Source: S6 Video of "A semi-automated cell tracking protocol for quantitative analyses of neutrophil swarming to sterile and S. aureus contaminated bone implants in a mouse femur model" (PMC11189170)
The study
The authors image bone marrow next to a transfemoral pin, sterile or contaminated with MRSA, in live anaesthetised Catchup mice, and develop a protocol to segment, track and measure moving neutrophils.

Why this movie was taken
It compares two ways of tracking neutrophils. Red is tdTomato, expressed by neutrophils; autofluorescent objects can also appear. Left: a user tracked cells by hand in TrackMate. Right: cells were segmented with a trained Weka classifier, then tracked in TrackMate with a filter for displacement above 16 µm and manual editing. Circles mark tracked cells and lines their tracks; the line colours are not explained. Two-photon stacks (60 µm deep) were projected to 2D, with stationary signal subtracted. By the general methods, one frame per 30 s for 30 min (60 frames); no clock is printed. Scale bar 100 µm. Whether the pin was sterile or infected, and the hour after implantation, are not stated.

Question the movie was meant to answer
Which cells does each method track, and how do the tracks compare?

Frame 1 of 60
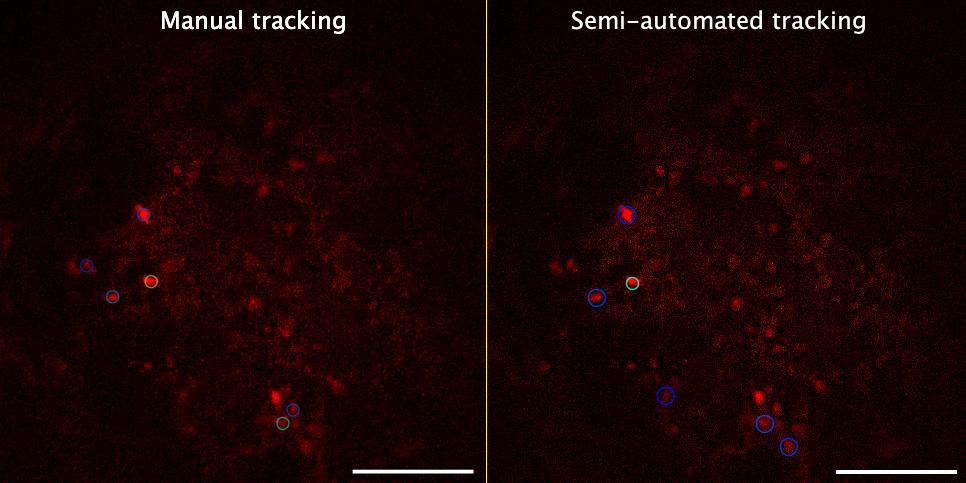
The marrow beside the pin holds neutrophils, seen here through tdTomato, which Catchup mice express under control of the neutrophil gene Ly6G. Marrow is where neutrophils are made and stored, so many bright bodies may be residents rather than recruits. In other injured or infected tissues, neutrophils crawl by actin-driven amoeboid movement, following damage signals, formyl peptides and chemokines; early arrivals can release LTB4, which draws others into a swarm. Whether that happens here cannot be told from one frame. The field and its tracks match the paper's sterile-pin recording at 4 hours, so surgical damage, not bacteria, is the likelier stimulus.

At the start, the neutrophils are scattered singly or in small loose groups about 10 µm across, with no dense swarm. Their tdTomato varies widely, probably from differences in maturity, reporter level or depth, and some objects may be autofluorescent. Subtracting stationary signal has probably hidden still cells, so this is not a full count.

Each method follows six objects. Four appear to be the same cells, including the brightest one. The user alone picks two others, while the classifier alone picks a very dim object and one at the edge of the lower cluster. A bright cell in that cluster is circled by neither, perhaps because it moves little. No tracks exist yet, so motility remains to be tested.

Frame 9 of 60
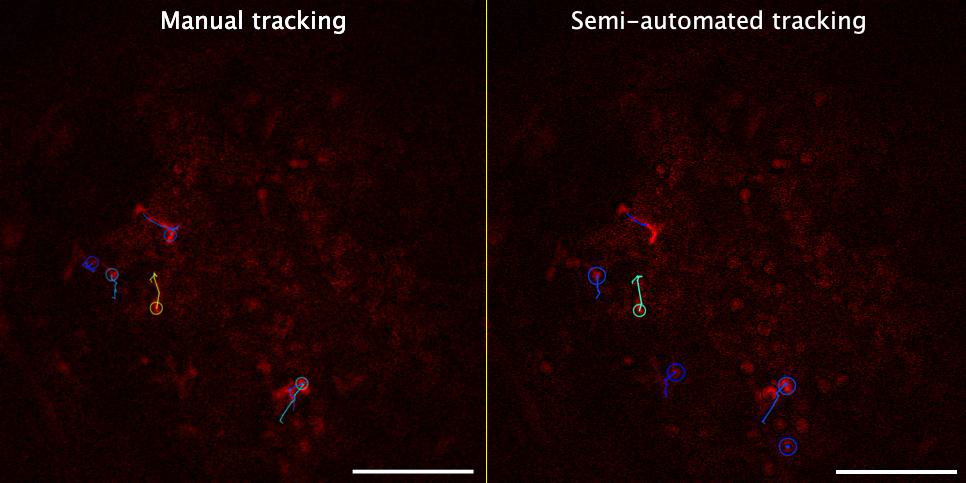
Several neutrophils are now crawling, but without a shared direction, so nothing yet resembles a swarm. Over about 4 minutes, the lower-cluster cell tracked by both methods travels nearly 40 µm (about 9 µm/min) to its bright neighbour, though depth projection could fake contact. That neighbour, untracked at frame 1, stretches too. Another cell lingers, then moves roughly 20 µm in a minute, perhaps a stop-and-go switch; a second body appeared just ahead of it, so both methods may instead have jumped cells.

The brightest object separates: one part stays while the other advances about 28 µm, becoming forked, then elongated. It was probably two touching cells, though a stretched cell leaving a tail is possible. The forks suggest actin-driven fronts probing the marrow. The semi-automated circle disappears during this reshaping while the manual one continues, probably because segmentation struggles with irregular cells.

The classifier's dim object does move, whereas its lower-edge object stays put and the user's extra leftmost cell only jitters.

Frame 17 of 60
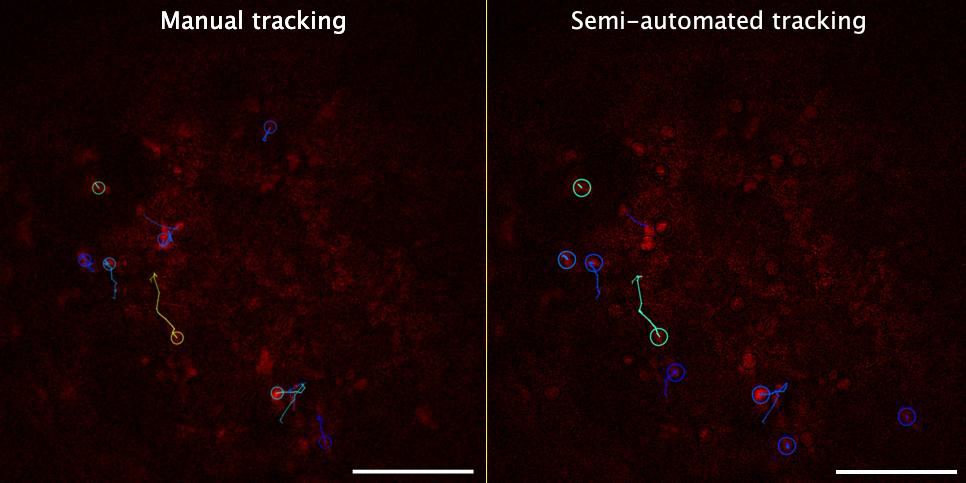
Neutrophil movement remains intermittent and uncoordinated, with no swarm. The central cell pauses for about 1.5 minutes, then turns and crawls roughly 30 µm, probably as its actin-rich front repolarises. Both methods follow this stop-and-go step, but two methods agreeing cannot exclude that both jumped to a second cell earlier.

In the lower cluster, the tracked cell overlaps its bright neighbour, then a bright, rounder body emerges about 20 µm back the other way. It may be a reversal after contact, but it lies where the neighbour itself had stayed, so both tracks have probably switched cells. A nearby cell darts about 17 µm within a minute, and only the user follows it.

The forked cell stops advancing and breaks into several lobes, probably adjoining cells, weakening the view of one branching neutrophil; the classifier still does not recover it. Both methods now share the leftmost cell and a faint newcomer above it, which perhaps crawled in from another depth. The classifier's dim object pauses, and its lower-edge object stays still.

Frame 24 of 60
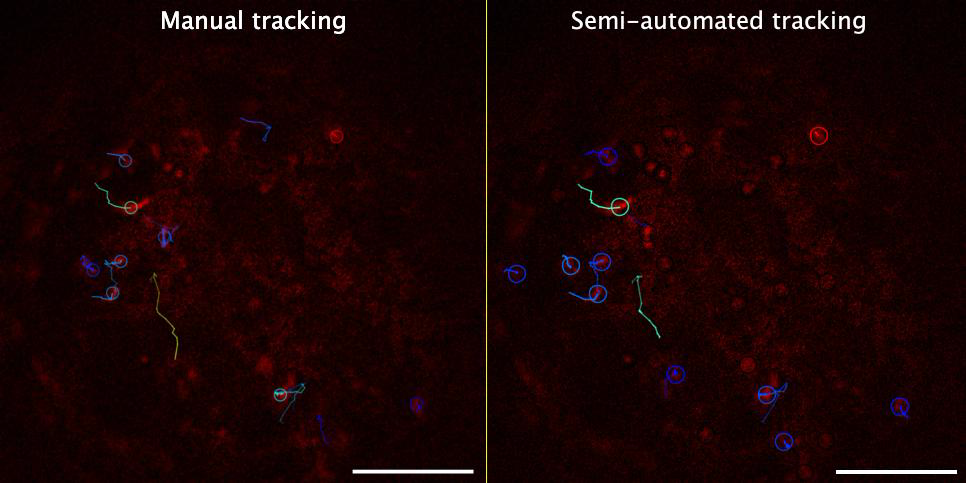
Neutrophils on the left side of the marrow now share a direction, the first local alignment here. The faint newcomer crawls about 30 µm toward the lobed cluster, fastest in the last minute (nearly 20 µm), and ends brighter and stretched beside another bright body. Newly tracked cells above and below it each go about 17 µm the same way, and the pair between them shifts slightly. The lobed cluster holds its place, so drift of the whole tissue is unlikely. A shared chemoattractant could align them, but so could marrow structure; no dense swarm has formed.

Elsewhere, one upper cell crawls the opposite way, followed only by the user. The central cell covers about 17 µm more before its tracks end, the classifier's first, probably as it dims or leaves the imaged depth. The lobed cluster resolves into stacked rounded bodies, favouring adjoining cells. The bright lower-cluster cell nearly stops, and the classifier's lower-edge object barely moves.

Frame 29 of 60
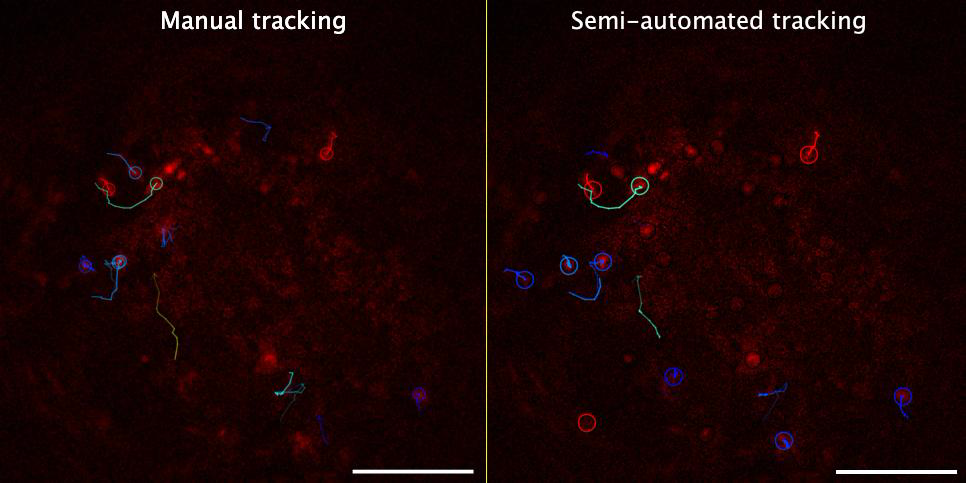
Left-sided neutrophils now turn toward separate neighbours, so the shared direction has broken up and a single common attractant looks less likely. The former faint newcomer curves away from the lobed cluster and covers nearly 30 µm in 2.5 minutes, much of it in the first 30 seconds. It slows and dims beside a small group of bright cells. Those cells brighten in place, perhaps by rounding up or shifting in depth, so their brightening is not evidence of recruitment.

Below, one neutrophil crawls about 26 µm to a nearly still neighbour and overlaps it. They may be in contact, or stacked at different depths. The classifier keeps one circle where the user had two, probably because segmentation fuses touching cells.

Both methods follow an upper-right cell moving about 17 µm and a newly tracked left-hand one. Only the user keeps the uppermost left cell, and follows the bright lower-cluster cell about 20 µm before losing it too. The lobed cluster dwindles to one clear body, again favouring separate cells.

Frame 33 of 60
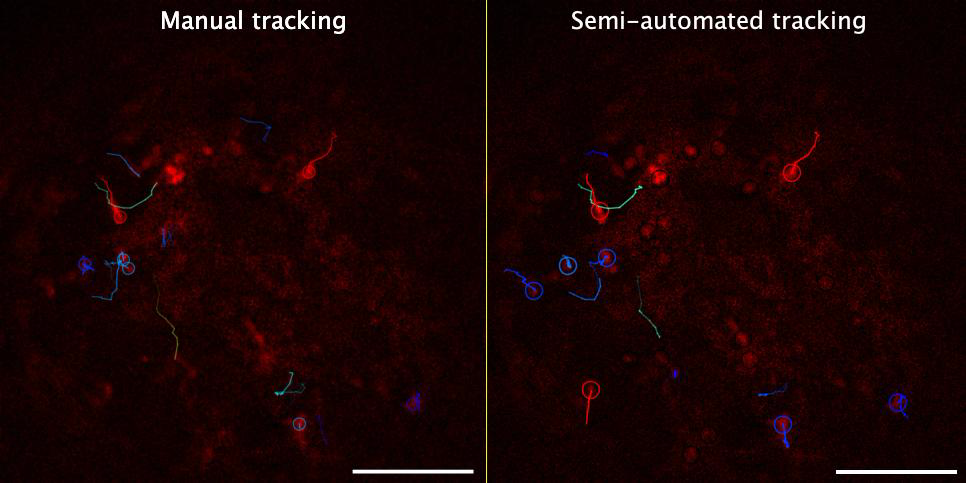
Individual neutrophils keep crawling along separate courses, and no shared destination emerges. Over 2 minutes the upper-right cell covers about 22 µm, its longest run yet, while the left-hand cell stretches, brightens and moves roughly 20 µm toward the overlapping pair. Both methods follow these steady runs, which fit sustained front-rear polarity better than jitter.

The pair separates by about 8 µm, so their meeting was brief contact or stacking at different depths. The user marks both, but the classifier still circles one.

The classifier alone follows a very dim lower-left object that travels about 27 µm, supporting a real motile cell, and a leftmost one that shifts about 12 µm. Its lower-edge object finally moves, also about 12 µm, and the user picks it up late.

The former newcomer is lost beside the bright group, which becomes more compact and brighter; it may have joined or changed depth, so one small cluster is not evidence of swarming. A second body appears within 30 seconds beside the lower-cluster neighbour, probably from another depth; neither method tracks it.

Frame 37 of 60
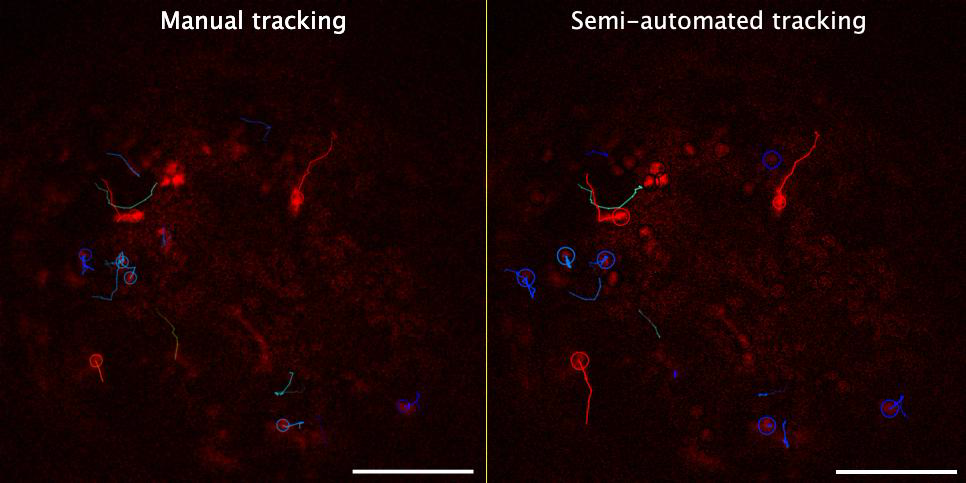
Two of the brightest neutrophils show that running, pausing and turning are part of one motility programme. The left-hand cell advances about 7 µm, rounds up for roughly a minute, then turns almost at right angles and stretches, its leading end moving about 17 µm, most of it in the last 30 seconds. It probably rebuilt its actin-rich front on another side. Since it veers away from the separating pair, the pair was probably not its target. The upper-right cell keeps its heading for about 26 µm, peaking near 13 µm in 30 seconds before slowing.

The dim lower-left cell also pauses between two quick runs, and the user now tracks it too, strengthening the case for a real neutrophil.

The bright group gains a third rounded, cell-sized body within 30 seconds, about 8 µm from where the former newcomer was lost. This could be the newcomer joining, but such a sudden appearance also fits a cell moving in from another depth; three bodies are a small cluster, still not a swarm.

In the lower cluster, the classifier treats neighbouring bodies as two cells, whereas the user's track jumps about 12 µm from one to the other, probably an identity switch.

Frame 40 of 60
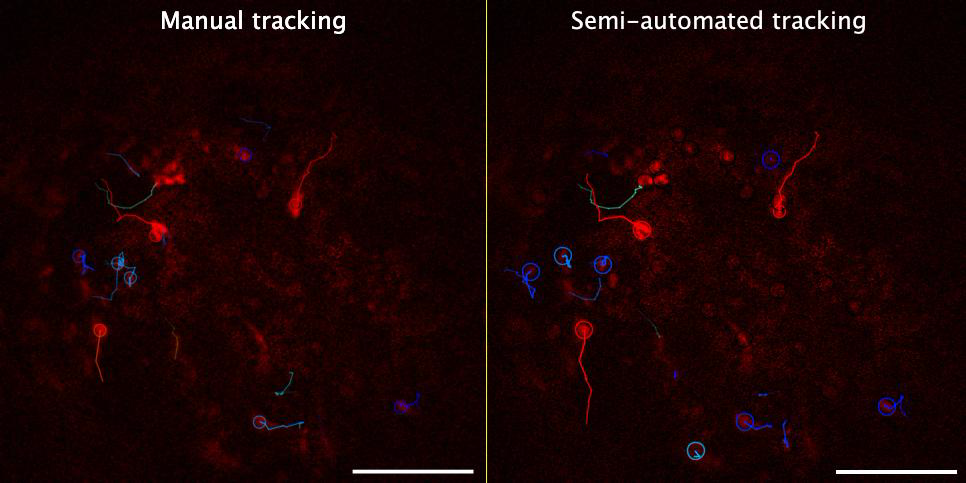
The left-hand neutrophil crawls by extending first and pulling its body up afterwards, as expected when an actin-rich front leads and the rear then contracts. Its front stretches ahead while the tracked position moves only about 4 µm. The body then surges about 16 µm in 30 seconds, and the cell rounds up and almost stops. It halts over a dimmer body already lying in its path, which can no longer be separated from it. Contact might have stopped it, but the two may be at different depths.

The dim lower-left cell speeds up, covering about 26 µm in 1.5 minutes and brightening, perhaps by rising into better focus. The upper-right cell slows to under 10 µm, ending its long run. One lower-cluster cell goes nearly 20 µm, fastest at first. Both methods follow all four, but their runs and pauses are out of step and their headings differ, so there is still no swarm.

The methods differ on new, slow objects: the user alone adds one near the top, the classifier one at the lower edge.

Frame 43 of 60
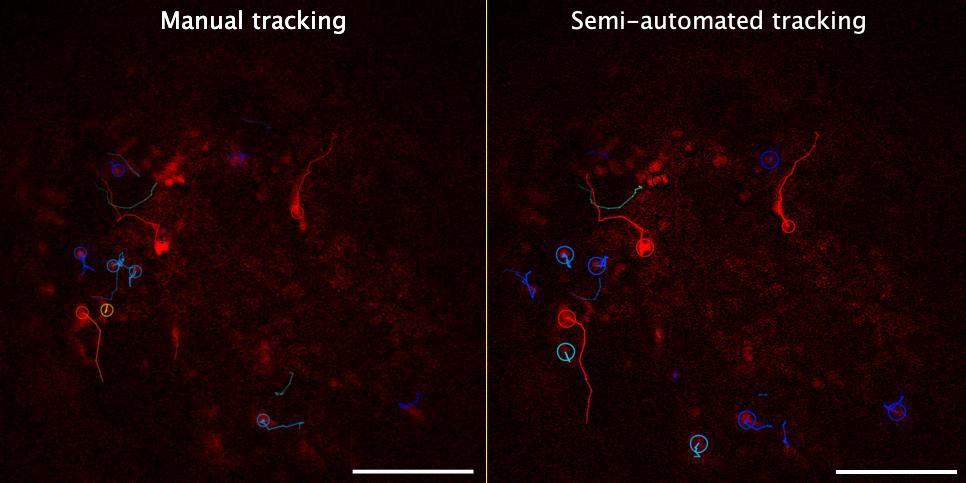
The two lower-left and left-hand neutrophils go on steering independently. The left-hand cell restarts at once, turning sharply toward the lower marrow, moves about 12 µm in 30 seconds, then nearly stops for a minute. A dimmer body stays behind, then fades. It may be the body the cell had halted over, so any contact arrest was short-lived, but a slowly retracting rear is possible.

The dim lower-left cell veers away from the overlapping pair, covers about 15 µm in a minute and then slows. Its turn leaves the pair an unlikely target.

The upper-right cell pauses for a minute before a dimmer body appears about 14 µm ahead. The classifier jumps to it while the user stays on the brighter body behind, so this may be an extended front or a second cell.

An elongated body brightens untracked near where the central cell was lost, perhaps that cell returning from another depth. The small bright cluster stays in place, with no swarm forming.

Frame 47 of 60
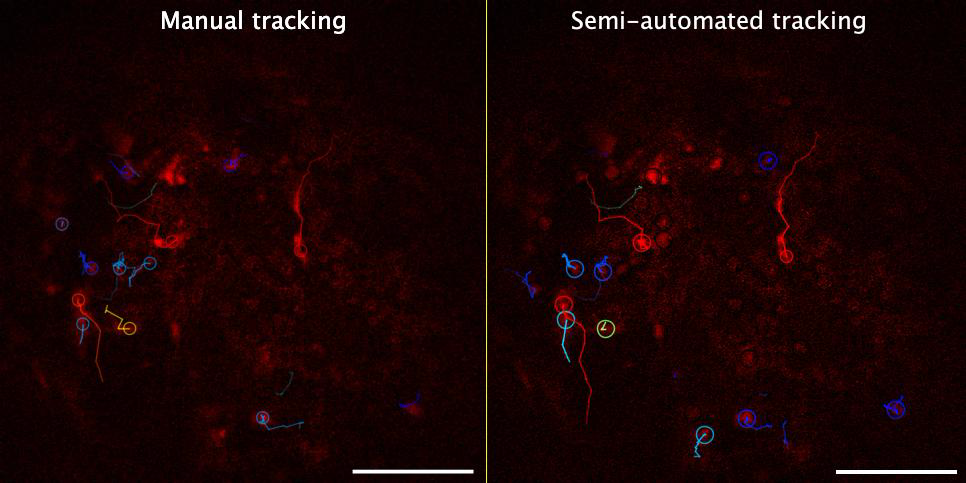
The neutrophils stay in stop-and-go migration, but two now come close together. Below the dim lower-left cell, which advances only about 12 µm, another neutrophil creeps along at about 3 µm per 30 seconds, then surges about 17 µm in the last 30 seconds to end roughly 13 µm behind it. It might follow a cue from that cell, take the same marrow path, or be a track jump; one close approach does not make a swarm.

The upper-right cell resumes its old heading. The body ahead brightens and both methods settle on it, favouring an extended front that the cell body filled, although dim signal left behind keeps a second cell possible. It then advances about 12 µm in the final 30 seconds.

The left-hand cell barely moves, and a dimmer body separates about 16 µm beside it. The user's circle shifts toward that body while the classifier's stays on the brighter one, so two cells had probably overlapped. A newly tracked neutrophil zigzags, and the bright cluster stays in place.

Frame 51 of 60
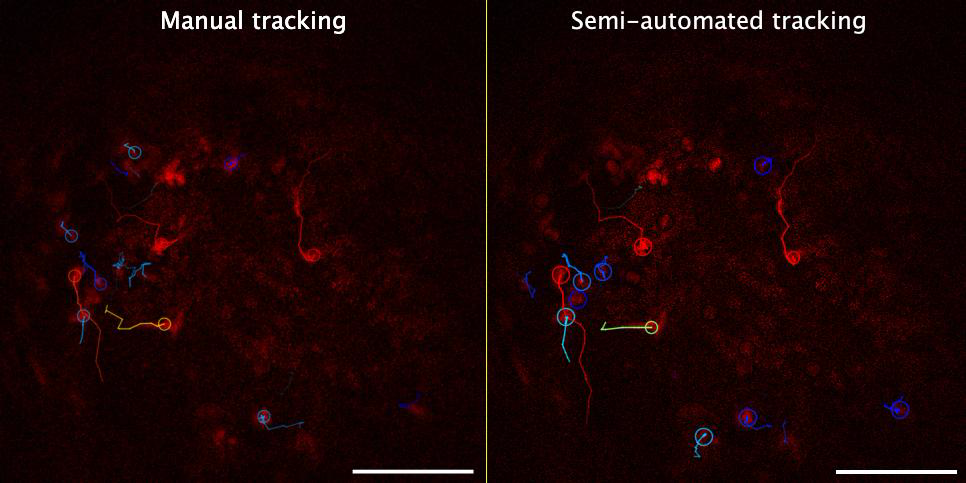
The neutrophils still run and pause independently, and the suggestion that one was following another weakens. The dim lower-left cell moves about 25 µm toward the upper marrow, quickest in the first and last 30 seconds, while the cell behind it stalls. Their gap widens from roughly 13 to 36 µm, so their closeness was probably a shared path or chance.

The former zigzagging cell now runs nearly straight for 30 to 40 µm, slowing once, and reaches a nearly still, elongated body. This fits a front that has stabilised on one side, though the two may be at different depths, and contact does not show attraction.

The upper-right cell moves about 10 µm early, then stops. The bright left-hand cell stays put while the dimmer body beside it fades. The user's circle returns from that body to the bright cell, so the methods agree again there and the detour was probably a brief identity switch. The user drops the pair, while the classifier keeps one. The bright cluster does not grow.

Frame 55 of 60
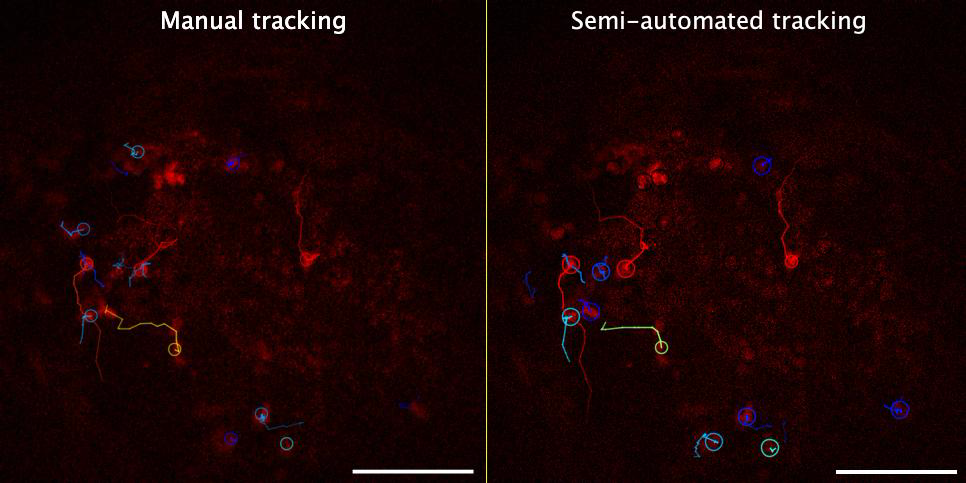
The neutrophils still alternate runs and rests out of step, with no swarm. The left-hand cell ends its long pause: it starts slowly, crosses about 11 µm in one 30 s step, then slows after some 20 µm toward the lower left. It dims, perhaps by leaving the best-sampled depth. Both methods follow it.

The former zigzagging cell turns almost at right angles on reaching the elongated body, moving about 20 µm along that body's axis. A rounded body of steady brightness stays at the corner, where the elongated body already lay, so the traveller probably went past it, perhaps guided by the same marrow gap. Both tracks may instead have passed onto part of the elongated cell; the user's circle leads the classifier's in the turn, as expected if they mark different parts of a stretched shape.

The dim lower-left cell decelerates to a stop after about 12 µm, while the upper-right cell rests. Only the classifier follows a nearby cell creeping about 16 µm, and it finds a new lower-edge object before the user does.

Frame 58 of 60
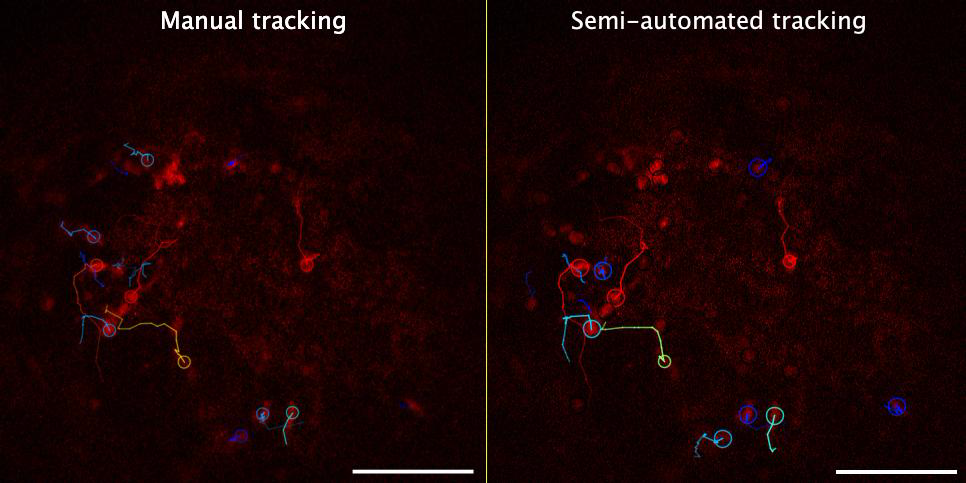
The left-hand cell and the cell that had stalled below the dim lower-left one are drawing closer, but this is still only a local approach, not a swarm. The left-hand cell travels about 25 µm, half of it in the first 30 seconds before slowing, which is consistent with its front staying polarised. The formerly stalled cell's circles jump 12–14 µm to the place of the creeping neighbour, then turn downward. The old spot is empty after that step and the classifier's track of the creeping neighbour ends, so the two cells may have overlapped or swapped identities. An elongated body then appears between the approaching cells, perhaps the hidden one. The gap between them falls from about 60 to 33 µm.

A lower-edge newcomer crawls nearly 30 µm to about 23 µm from a barely moving neighbour, followed by both methods. The dim lower-left cell creeps only 8 µm toward the old pair, where the classifier still keeps its circle; the upper-right cell rests.

The former zigzagging cell's tracks advance, then jitter, while the rounded body stays at the corner with unchanged brightness. That body is probably the earlier resident, so the traveller may have turned past it, though an exchange of cells cannot be excluded.

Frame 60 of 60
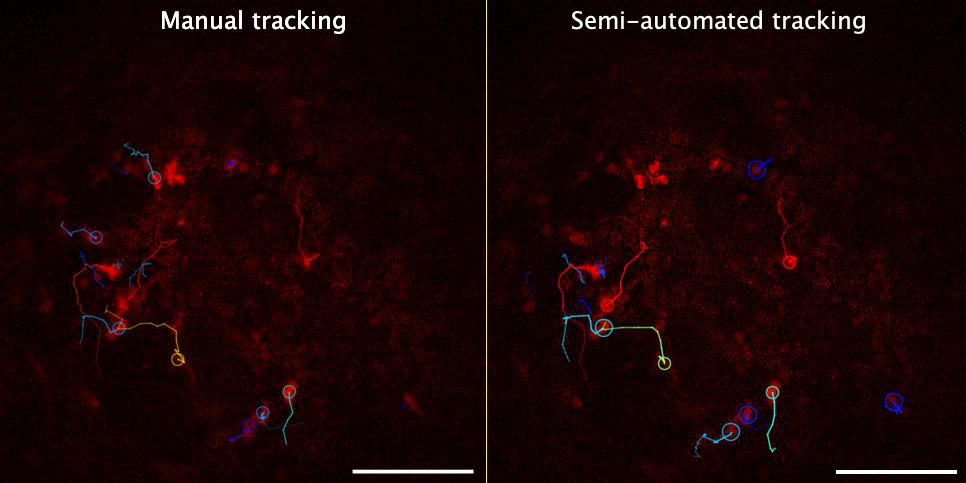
The marrow ends the recording with neutrophils still running and resting out of step; small contacts form, but no swarm. The dim lower-left cell shifts about 12 µm toward its neighbour, and the two become one bright, stretched shape. They may be touching or stacked in depth. Both methods' circles vanish there, probably because the bodies can no longer be separated.

The left-hand cell moves about 10 µm onto the elongated body ahead, then stops, while the cell below surges late, so their gap narrows from roughly 33 to 19 µm. The lower-edge newcomer covers about 17 µm, slowing as it passes its neighbour, which was therefore probably not its target.

Only the user follows a cell steadily for about 16 µm to the small bright cluster. A bright body already lay there, so this may be joining or a track switch.

The user's circles also disappear from the resting upper-right and left-hand cells, though both remain visible.

